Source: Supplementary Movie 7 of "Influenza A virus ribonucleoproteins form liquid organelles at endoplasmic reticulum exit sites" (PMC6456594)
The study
The authors examine the spots that form in the cytoplasm of infected cells where viral ribonucleoproteins (vRNPs, the viral RNA segments with their bound proteins) gather. They film tagged vRNPs in living cells and test the effect of various treatments, including drugs against the cytoskeleton.

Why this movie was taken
It is the solvent control for companion movies with nocodazole (depolymerizes microtubules) or latrunculin A (depolymerizes actin). Human A549 lung epithelial cells were transfected with GFP-tagged viral nucleoprotein (GFP-NP) and at the same time infected with PR8 influenza virus (MOI 10, per the movie description). DMSO alone was added at 8 h post-infection (the figure legend says the drugs were added at 4 h), and one cell was filmed at 10 h. The single grey-scale channel is GFP-NP, which is built into vRNPs. One frame every 2 s for 5 min; clock in min:s. Scale bar 10 µm. A white box, where present, was added by the authors.

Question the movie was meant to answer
How do the GFP-NP spots behave over a few minutes when the cytoskeleton is left intact?

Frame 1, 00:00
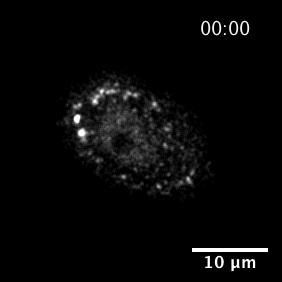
This lung epithelial cell is probably in the late phase of influenza infection, when newly made genome segments leave the nucleus and collect in the cytoplasm before budding. Each vRNP is one of eight viral RNA segments coated with nucleoprotein and carrying a polymerase. In other work, exported vRNPs bind the host GTPase Rab11 on recycling membranes and gather into spots, where the different segments are thought to meet and form complete genomes. Microtubule motors and actin could carry, hold or stir these spots, and the spots might also fuse and exchange material as liquid condensates do. With DMSO alone both filament systems should be intact, so this cell gives the baseline motion.

At the start, much of the bright GFP-NP is already concentrated in cytoplasmic spots. Two dominate one end of the cell, each roughly 1 µm across and so probably holding many vRNPs; a chain of smaller, partly touching spots curves beside them, and dimmer ones are scattered toward the opposite end. The faint interior haze with a dark patch is probably the nucleus, perhaps with a nucleolus, though no marker confirms it. GFP-NP also exists outside vRNPs, so haze need not be assembled genome. One frame cannot show whether touching spots are fusing, separating or merely neighbours.

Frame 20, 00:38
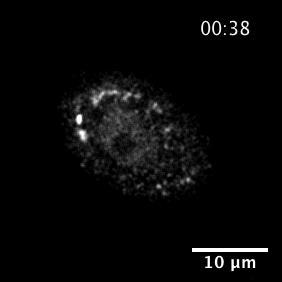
Over these 38 s the larger vRNP accumulations stay put while their shapes and smaller neighbours change, so local remodelling outweighs long-range transport. The two largest spots remain within about half a micrometre of where they began. The one nearer the cell's middle goes from round to wedge-shaped by about 6 s, extending toward a faint patch that lay beside it, and it stays irregular. It may be taking in neighbouring material, or being pulled by membrane or motors; a liquid body left alone would tend to round up again, so continued pulling or incomplete merging is plausible.

The small pair beside the other large spot loses its two-part form within about 12 s, lingers as dim signal to about 00:20 and then fades, without visibly joining the large spot. These vRNPs could have dispersed or moved out of the focal plane. The curved chain keeps its course, its beads now less distinct, which suggests that something anchors it, perhaps membrane or cytoskeleton. The spots dim slightly near 00:34 to 00:36, but the nuclear haze dips with them, so this is not vRNP loss.

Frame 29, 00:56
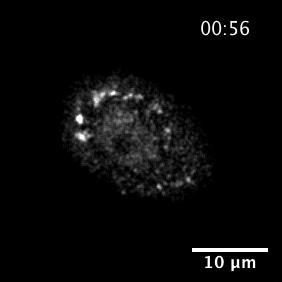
The vRNP accumulation nearer the cell's middle keeps remodelling without leaving its place. It broadens from a compact wedge within a few seconds, and its long axis swings round by about 30° by 00:48. A dimmer arm toward the presumed nucleus shows at 00:46 and, after weakening, again at 00:56, so the body and arm then span about 2 µm. vRNPs may be joining, leaving or being drawn out along a membrane or filament, but nothing visibly detaches or arrives from afar. Its continued irregularity supports pulling or a multi-part cluster over a single relaxed droplet, though a small vesicle cluster shifting or turning in the focal plane could look the same.

Its large neighbour, by contrast, only becomes slightly less elongated. The two are now about 2.2 µm apart, slightly farther than before, and do not fuse. The curved chain still holds its course, and its beads look more separate at the end; that appears only in the last frame, so lasting separation is unproven. Over this interval, local reshaping again outweighs travel.

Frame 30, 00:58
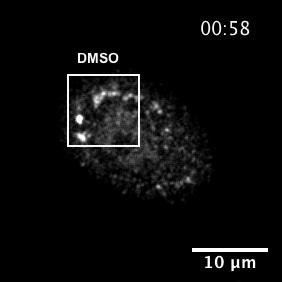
Over these 2 s the vRNP accumulations hold their places, and only fine detail within them changes. In the curved chain, GFP-NP signal again bridges two of the beads that looked separate at 00:56, so that separation did not last. The beads may be jostling on a shared membrane or filament, but a change this brief could equally be focus or noise.

The irregular accumulation nearer the cell's middle becomes more compact, and its arm toward the presumed nucleus shrinks to a faint spot just beside it. Some vRNPs may be separating or being drawn back in, though one frame cannot show which. Its large neighbour is essentially unchanged, and the two still do not fuse.

The authors' box now marks the region holding these two accumulations and most of the chain; its appearance is not a treatment, since DMSO was added hours earlier.

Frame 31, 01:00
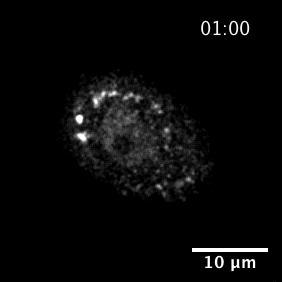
Over these 2 s the vRNP accumulations again stay in place, with small rearrangements inside the clusters and no transport across the cytoplasm. At the chain end nearest the two large accumulations, a broad wedge of GFP-NP tightens into a brighter, elongated bead, and its neighbours look more distinct. vRNPs may be regrouping on a shared membrane, but several beads sharpen together, so a slight focus change could explain much of this.

The faint spot beside the irregular accumulation is no longer distinct; only dim signal extends from that side. That gives no support for a vRNP cluster having separated, though reabsorption, dispersal and loss of focus all remain possible. The rounder neighbour stays compact and unfused.

The interior haze and its dark patch now stand out more clearly. This fits a nucleus with a nucleolus, and the vRNP chain curves around it about 2 µm away, in what would be perinuclear cytoplasm.

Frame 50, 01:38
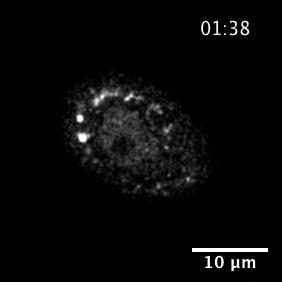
The vRNP accumulation nearer the cell's middle now rounds up in place. It is still clearly elongated at 01:24, thickens by 01:32 and is compact by 01:38, with only a short stub toward the presumed nucleus. This weakens my earlier argument from its persistent irregularity: a liquid-like body relaxing once pulling eases would look like this. A vesicle cluster packing together or turning would too, and the final shape rests on one frame.

Its neighbour becomes rounder and loses about a third of its bright area while the rounding accumulation does not dim. Bleaching would affect both, so a local loss of vRNPs or a shift in depth is likelier. vRNPs could be passing between the two, but nothing visibly crosses the gap. They end about 2.5 µm apart, centre to centre, unfused. From about 01:32 a dim GFP-NP spot appears some 1.6 µm beyond the rounding accumulation, on the side away from that neighbour, perhaps a small cluster gathering or coming into focus.

In the curved chain, two beads just beyond the persistent gap draw into a short bright rod, while the beads before the gap blur into a band. Material probably redistributes locally along a shared membrane or filament, which would explain why the chain keeps its course even as individual beads lose their identity.

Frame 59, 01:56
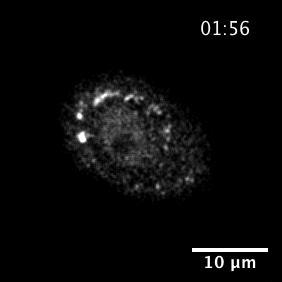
The rounding of the vRNP accumulation nearer the cell's middle does not last, so it was not settling into a relaxed droplet. It stays fairly compact until about 01:48, lengthens by 01:50 and ends as a tilted block, with a thin, dim arm still directed toward the presumed nucleus. The arm's repeated return on the same side suggests a lasting attachment, perhaps a membrane tubule or filament that tugs on the cluster, although a vesicle cluster turning in place could also look like this.

Its neighbour keeps shrinking and shifts about 0.25 µm toward the chain, where a faint GFP-NP patch becomes clearer beside it. vRNPs may be passing into that patch, but no transfer is resolved, and a focus change could shrink the spot too. The two accumulations are now slightly farther apart, which gives no sign of approaching fusion.

In the chain, the beads before the gap merge into a smooth band only in the last frame, while the gap itself persists.

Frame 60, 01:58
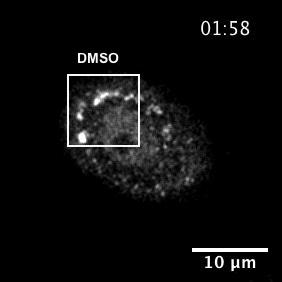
The vRNP accumulations again rearrange within their places, and the smaller of the two large ones changes most. It goes from round to tapered and dimmer, pointing at the faint patch on its chain side. Weak GFP-NP signal lies between the two, but it was already there at 01:54 and 01:56, and it looks stronger now only because the whole cell, nuclear haze included, is about a fifth brighter in this frame. The taper fits vRNPs being drawn out briefly along a shared membrane or filament; the link adds no evidence of exchange, and a single 2 s step cannot give a direction of flow.

In the chain, the smooth band seen at 01:56 resolves into beads again, so they had not fused; the rod beyond the gap also looks like two beads. vRNP clusters probably jostle on a common support, at the limit of what the optics can separate. The gap persists.

The irregular accumulation keeps its tilted block shape, while its arm toward the presumed nucleus fades to a trace, as it has before.

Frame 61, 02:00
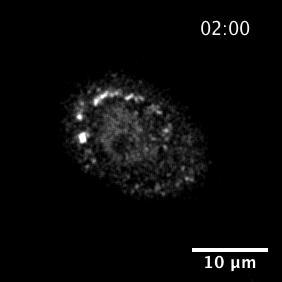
The smaller of the two large vRNP accumulations rounds up within 2 s. The weak GFP-NP signal between it and the patch on its chain side also fades, but the nuclear haze dims by about a quarter at the same time, so that fading is a change in the whole image and says nothing about exchange. The rounding itself would fit a brief tug that relaxed, a vesicle cluster turning or a small focus change, and such rapid reversals say little about whether the spot is liquid.

In the chain, vRNP beads again blur into a more continuous band, while the rod beyond the gap looks like one piece and the gap persists. This back-and-forth favours jostling on a common support, near the resolution limit, over stepwise fusion. The dimmer forked group that continues the chain beyond the rod stays where it was.

The irregular accumulation keeps its block shape and place. The dark patch within the haze is now fully in view, still consistent with a nucleolus.

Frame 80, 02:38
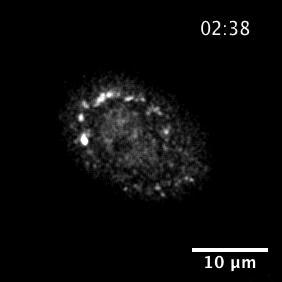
The chain now shows slower redistribution: over tens of seconds its vRNPs regroup along the arc while the arc itself keeps its course. At 02:06 to 02:12 the brightest bead sits at the end nearest the two large accumulations. From about 02:20 that end stretches and dims, and the GFP-NP concentrates about 1 µm further along by 02:38. vRNP clusters may have slid along a shared membrane or filament, although unequal dimming of neighbouring beads could look the same. The gap persists.

The faint patch beside the smaller accumulation tightens into a short rod, visible from about 02:08 and brightest at the end, while the nuclear haze stays level. Its persistence makes it a real vRNP cluster rather than a focus flicker; local gathering seems likely, but no source is visible.

The irregular accumulation changes from block to teardrop, its dim arm recurring on the nuclear side, which again favours a lasting attachment. Both large accumulations shift by about 0.3 µm, partly shared with the rest of the cell, and remain unfused.

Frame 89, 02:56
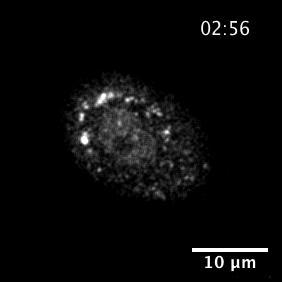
The vRNP accumulations stay anchored while their outlines keep changing. The irregular one goes from a teardrop to a rounder body with a dimmer lobe facing its smaller neighbour. At 02:44 and 02:48 dim GFP-NP extends from it toward the cell edge as well as the nucleus, so my idea of a single lasting attachment on the nuclear side looks too simple; several contacts, or loosely attached vesicles around a dense core, fit better.

The smaller accumulation stays compact until 02:52, then shows two lobes at 02:56. These could be vRNP clusters starting to separate, or a pair turning into view; one frame cannot decide. The rod beside it loosens into dimmer spots, so its gathering was probably temporary.

In the chain, the bead before the gap dims while the brighter stretch beside it stays put, and the gap persists. Two small spots, one beside the irregular accumulation and one near the cell edge, become clear from about 02:48 but barely move, suggesting local gathering or focus rather than transport.

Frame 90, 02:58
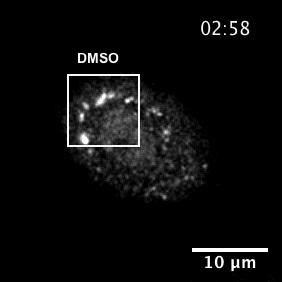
The vRNP accumulations again hold their places while small rearrangements come and go within 2 s. The patch beside the smaller accumulation, which looked loosened into dimmer spots at 02:56, is again one compact oval, so I was too quick to call its gathering temporary: this vRNP cluster probably stays together as its parts jostle or shift in focus.

The smaller accumulation stays elongated, but its far lobe dims and the two lobes are less distinct, which gives no support for separation. In the irregular accumulation, the lobe facing this neighbour no longer stands out, and the body becomes a tilted oval, broader toward the cell edge. Some vRNPs may have been drawn in, or a vesicle cluster may have turned.

The chain and its gap are essentially unchanged. A small spot over the presumed nucleus disappears, and the one near the cell edge fades; neither visibly travels, so noise or loss of focus is as likely as dispersal.

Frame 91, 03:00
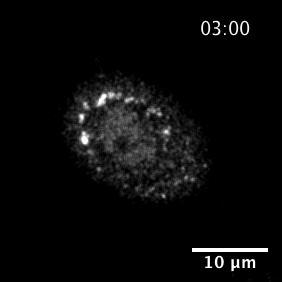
The vRNP accumulations stay anchored while their parts keep shifting. In the irregular one, the lobe facing its smaller neighbour is back as a small bead attached to a rounder body. Since it returns on the same side as at 02:56, it probably remained a distinct sub-cluster, which weakens my 02:58 idea that it had been drawn in. A dense core with loosely held vesicles fits better than one smooth droplet, though a small focus change could also reveal the bead. The neighbour becomes blockier, with a dim tail toward this accumulation, but the two do not fuse.

The patch on the chain side of that neighbour dims and looks two-part again, consistent with jostling rather than lasting separation. In the chain, a dim GFP-NP bead becomes distinct at the near side of the gap, narrowing it. Faint signal already lay there at 02:58, so local gathering or focus is likelier than arrival from afar. The rod beyond dims slightly without moving.

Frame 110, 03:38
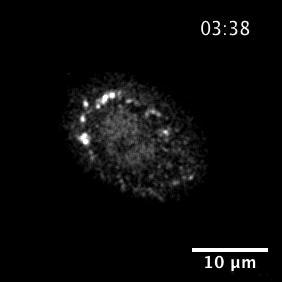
The vRNPs keep regrouping inside anchored clusters, and some of these changes now last tens of seconds. In the irregular accumulation, the small bead merges with the main body by 03:12, giving a broad oval that holds, with brief bulges, to about 03:32. At 03:38 the body is lobed again, with one lobe toward the cell edge. The sub-clusters therefore probably packed closely without fully mixing, although lobes overlapping in the focal plane would look the same.

Its neighbour shrinks to about 03:12 and then largely recovers, while the patch on its chain side brightens, passes through a two-bead stage near 03:26 and ends as a compact oval of similar size. Because the patch gains while the neighbour recovers, simple transfer between them is not supported.

In the chain, the bead before the gap fades within about 12 s, so the narrowing I noted at 03:00 was temporary. The next bead becomes bright and round, suggesting local gathering. At the opposite end, nearest the two large accumulations, a small vRNP bead becomes distinct from the main body by 03:32 to 03:38, probably left behind or pulled off. The rod beyond the gap loses about a fifth or more of its brightness while the nuclear haze stays level, so bleaching is unlikely; the presumed nucleolus blurs by the end, so a local shift in depth could contribute.

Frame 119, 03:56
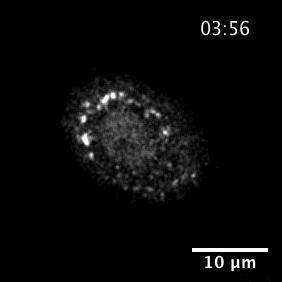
The vRNPs gather into a compact spot about 2 µm from the irregular accumulation, on the side away from its smaller neighbour. A dim spot had come and gone near this place before, and a faint streak about 1 µm long lay there at 03:38; it tightens by 03:44 and remains a distinct, brighter spot from 03:46, almost without moving. Scattered vRNP vesicles probably drew together at a site they had visited before, though a vertical strand turning or rising into focus would look similar.

The patch on the chain side of the smaller neighbour does the reverse: compact until 03:48, it flickers and ends dimmer and spread out. From 03:44 a small spot gathers beneath it, where the patch had a faint downward trail; it is distinct to about 03:52 and blurs by the end. It may be material shed by the patch, but no split is resolved. Nearby accumulations stay bright, so bleaching cannot explain the loss; loosening or a local shift in depth could.

The irregular accumulation alternates between oval and lobed, ending as a wedge, still in place. At 03:40 to 03:42 a dim spot sits about 1 µm away on its cell-edge side and is then lost as a separate spot; joining or dispersal is possible. The bead before the gap in the chain brightens again near the end.

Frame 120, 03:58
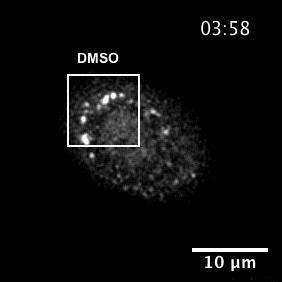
The vRNP accumulations hold their places over these 2 s, and only small internal changes are visible, so local jostling again outweighs transport. The compact spot that formed by about 03:48 on the far side of the irregular accumulation is still there in the same position. Its persistence for some 10 s favours a real vRNP cluster held on a local support, although a strand that has risen into focus would also stay.

In the chain, the bead before the gap also remains, so its return at 03:56 was more than a one-frame flicker, and the brightest beads stay separate. The smaller neighbour becomes rounder, while dim GFP-NP between it and the still-weak patch on its chain side looks slightly more spot-like. That hints at scattered vRNPs there but gives no evidence of flow.

The forked group further along the arc loses contrast on one side, and the spot across the presumed nucleus dims in place, either through slight loosening or a focus shift. The box edge covers the tip of the irregular accumulation, so its apparent shortening is not informative.

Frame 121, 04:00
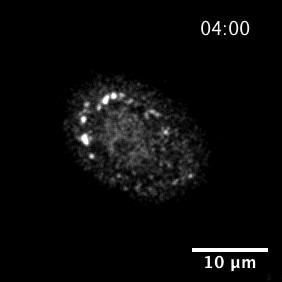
The vRNP accumulations stay anchored, and the clearest rearrangements over these 2 s occur along the arc. In the forked group, the single bright point gives way to several dim beads strung in a curve. vRNP clusters are probably spreading along a curved support there, though a small tilt in depth would also even out the signal. The side that lost contrast at 03:58 is visible again, so that loss was only flicker. The bead before the gap in the chain dims and broadens once more, while the small bead at the other end of the chain sharpens. This fits jostling without net transport.

With the box gone, the irregular accumulation shows its whole tapered body, with dim shoulders on both the cell-edge and nuclear sides. This again fits several loosely held sub-clusters around a dense core. The compact spot on its far side persists, which further supports a lasting vRNP cluster. A small spot at the opposite end of the cell appears displaced by about 0.4 µm, but one step cannot separate transport from flicker.

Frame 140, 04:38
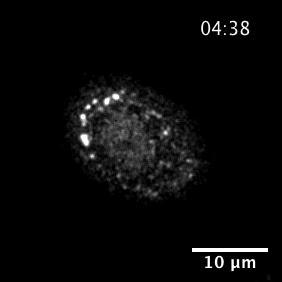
A vRNP cluster separates from the chain and moves along the arc, the clearest directed movement so far. From about 04:14 a dim prong grows on the bright elongated bead, on the side toward the two large accumulations, and it brightens into a clear lobe by 04:18. By about 04:30 it is a distinct bead, and by 04:38 it lies about 1.6 µm from its smaller parent. It covers roughly 1.1 µm from 04:26 to 04:38, about 0.09 µm/s, against a mean near 1.5 µm/s for influenza vRNP runs on microtubules in other cells (PMC3120830). Slow pulling along a membrane or filament, or short runs with pauses too brief to resolve, are plausible. The continuous path from lobe to bead argues against focus flicker or the unmasking of a neighbour. This qualifies my emphasis on jostling without net transport.

The bead passes the dim chain-end spot without visibly merging. The patch beside the smaller accumulation tightens into a bead. That accumulation grows a tail toward its irregular neighbour from about 04:18, which looks like a second bead at 04:30 before dimming, while a small spot at its chain side fades after 04:24. The irregular one extends a lobe toward the cell edge, then becomes compact again, but the two stay unfused. The compact spot on its far side persists, supporting lasting anchorage.

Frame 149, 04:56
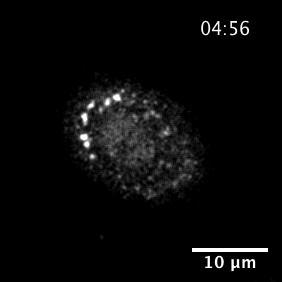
The vRNP clusters now both join and divide while the arc keeps its course. The bead that moved along the arc reaches the patch beside the smaller accumulation. They are separate at 04:40, linked as a rod at 04:42 and curved at 04:48 to 04:52, then form a single oval about 0.9 µm long at 04:56. Liquid-like fusion would give this bridging and compaction, but Rab11 vesicles packing tightly would look the same, and the final shape rests on one frame.

The irregular accumulation does the reverse: its body pinches by 04:44 and forms two bright spots, about 1 µm apart centre to centre and still distinct at 04:56. This is its clearest and most lasting division in the notes, probably through pulling along its length, though an end-on pair turning into view is possible. The outcome supports separable sub-clusters but does not exclude a liquid that splits under tension.

The smaller accumulation's tail toward this pair thickens without bridging the gap, and the compact spot beyond the pair stays anchored.

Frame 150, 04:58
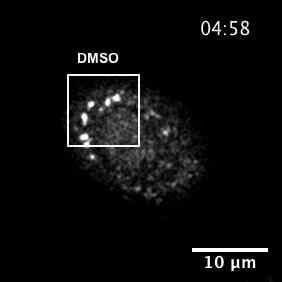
The vRNP cluster formed by joining of the moving bead and the patch stays single and becomes slightly shorter and rounder, with a faint tail toward the smaller accumulation. Its compact form therefore no longer rests on one frame. Rounding after contact is what liquid-like fusion would produce, but Rab11 vesicles drawing tightly together could look the same, and the change over 2 s is close to flicker.

The irregular accumulation's division also appears to hold: its upper spot remains distinct, though wider, and a dim arm reappears on the nuclear side. The box edge covers much of the lower spot, so its apparent shrinkage is not informative. The smaller accumulation keeps its tail without bridging the gap.

In the chain, the brightest bead extends a shoulder toward its neighbour, but the two stay separate. The compact spot beyond the divided pair remains anchored.

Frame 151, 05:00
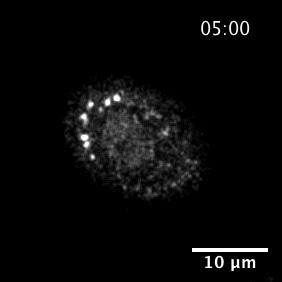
The divided vRNP accumulation remains two separate spots, now fully visible without the box. They lie about 1 µm apart, centre to centre, and the lower one is smaller but intact, so its apparent shrinkage at 04:58 was indeed the box edge. The dim arm on the nuclear side has faded again, in keeping with brief, recurring contacts or focus flicker.

The smaller accumulation becomes angular, with a dimmer, broader tail that still does not reach the pair. vRNPs are probably being pulled locally along a support, though one 2 s step cannot show flow. The cluster formed by joining stays single with its faint tail, which supports lasting association without distinguishing fusion from vesicle packing.

In the chain, the brightest bead loses its shoulder and rounds up, so that extension was transient. The compact spot beyond the pair stays anchored. With the cytoskeleton presumably intact, this cell ends as it began: mostly local remodelling, with occasional directed movement, joining and division.

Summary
Late in influenza infection, vRNPs collect in the cytoplasm. In other work they bind Rab11 membranes and gather into spots where genome segments may meet. Here GFP-NP marks two large accumulations and a beaded arc around the presumed nucleus. Most clusters stayed within about a micrometre, part of it a shared shift of the cell, while changing shape every few seconds. The irregular accumulation rounded by 01:38 but soon became irregular again; beads in the arc blurred, separated and regrouped. A compact spot formed near it by 03:46 and persisted. From about 04:14 to 04:38 a cluster grew out of the chain and moved along the arc; it linked with a patch beside the smaller accumulation at 04:42 and formed one body by 04:56. Meanwhile the irregular accumulation divided from 04:44. By 05:00 the vRNPs formed a row of mostly compact spots on one side of the nucleus. The clusters therefore seem anchored yet able to join and divide, probably on membrane or filaments. Liquid fusion and vesicle packing look alike here.

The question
With the cytoskeleton presumably intact, GFP-NP spots mostly remodel in place and occasionally move, join and divide. The movie answers partly. The frames at 00:00, 01:38 and 02:56 show reshaping with little travel; 04:26 to 04:38 shows directed movement, about 0.09 µm/s; 04:40 to 05:00 shows joining and division. Comparing 03:58 with 05:00 shows that the last changes endured at least briefly. This is one cell, apparently in one focal plane, and its largest spots saturate the image, so their vRNP content cannot be compared. Runs at the mean of about 1.5 µm/s reported for vRNPs (PMC3120830) would cross 3 µm between frames, so fast transport of dim vRNPs could be missed. The companion nocodazole cell keeps its spot pattern longer over two minutes, but one cell each, with different spots, cannot show which motions need microtubules. Nor can this movie show whether spots are liquid.

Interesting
First, the arc keeps its course while its beads change and slide by about 1 µm, mainly between 02:00 and 03:12. A perinuclear membrane or a filament bundle may guide vRNPs; infection remodels the ER, which carries vRNP components (PMC5680169). I am fairly sure of the arc, unsure of the support. Film GFP-NP with ER, Rab11 and microtubule markers in three dimensions.

Second, the irregular accumulation repeatedly extends arms and regains lobes, then divides along its length. Tension may split a cluster of separable parts. I am moderately sure of division, since a pair could have turned into view. Test with fast volume imaging, photobleaching half a spot, and acute motor inhibition.

Third, the rod just beyond the gap is bright until about 02:50, then fades to less than half by 05:00, while the forked group further on dims only slightly and the nuclear haze hardly changes. Bleaching is therefore unlikely. vRNPs may disperse there, or that cell edge, whose haze also thins, may leave focus. Photoactivating vRNPs in the rod would show whether they disperse or cross over.

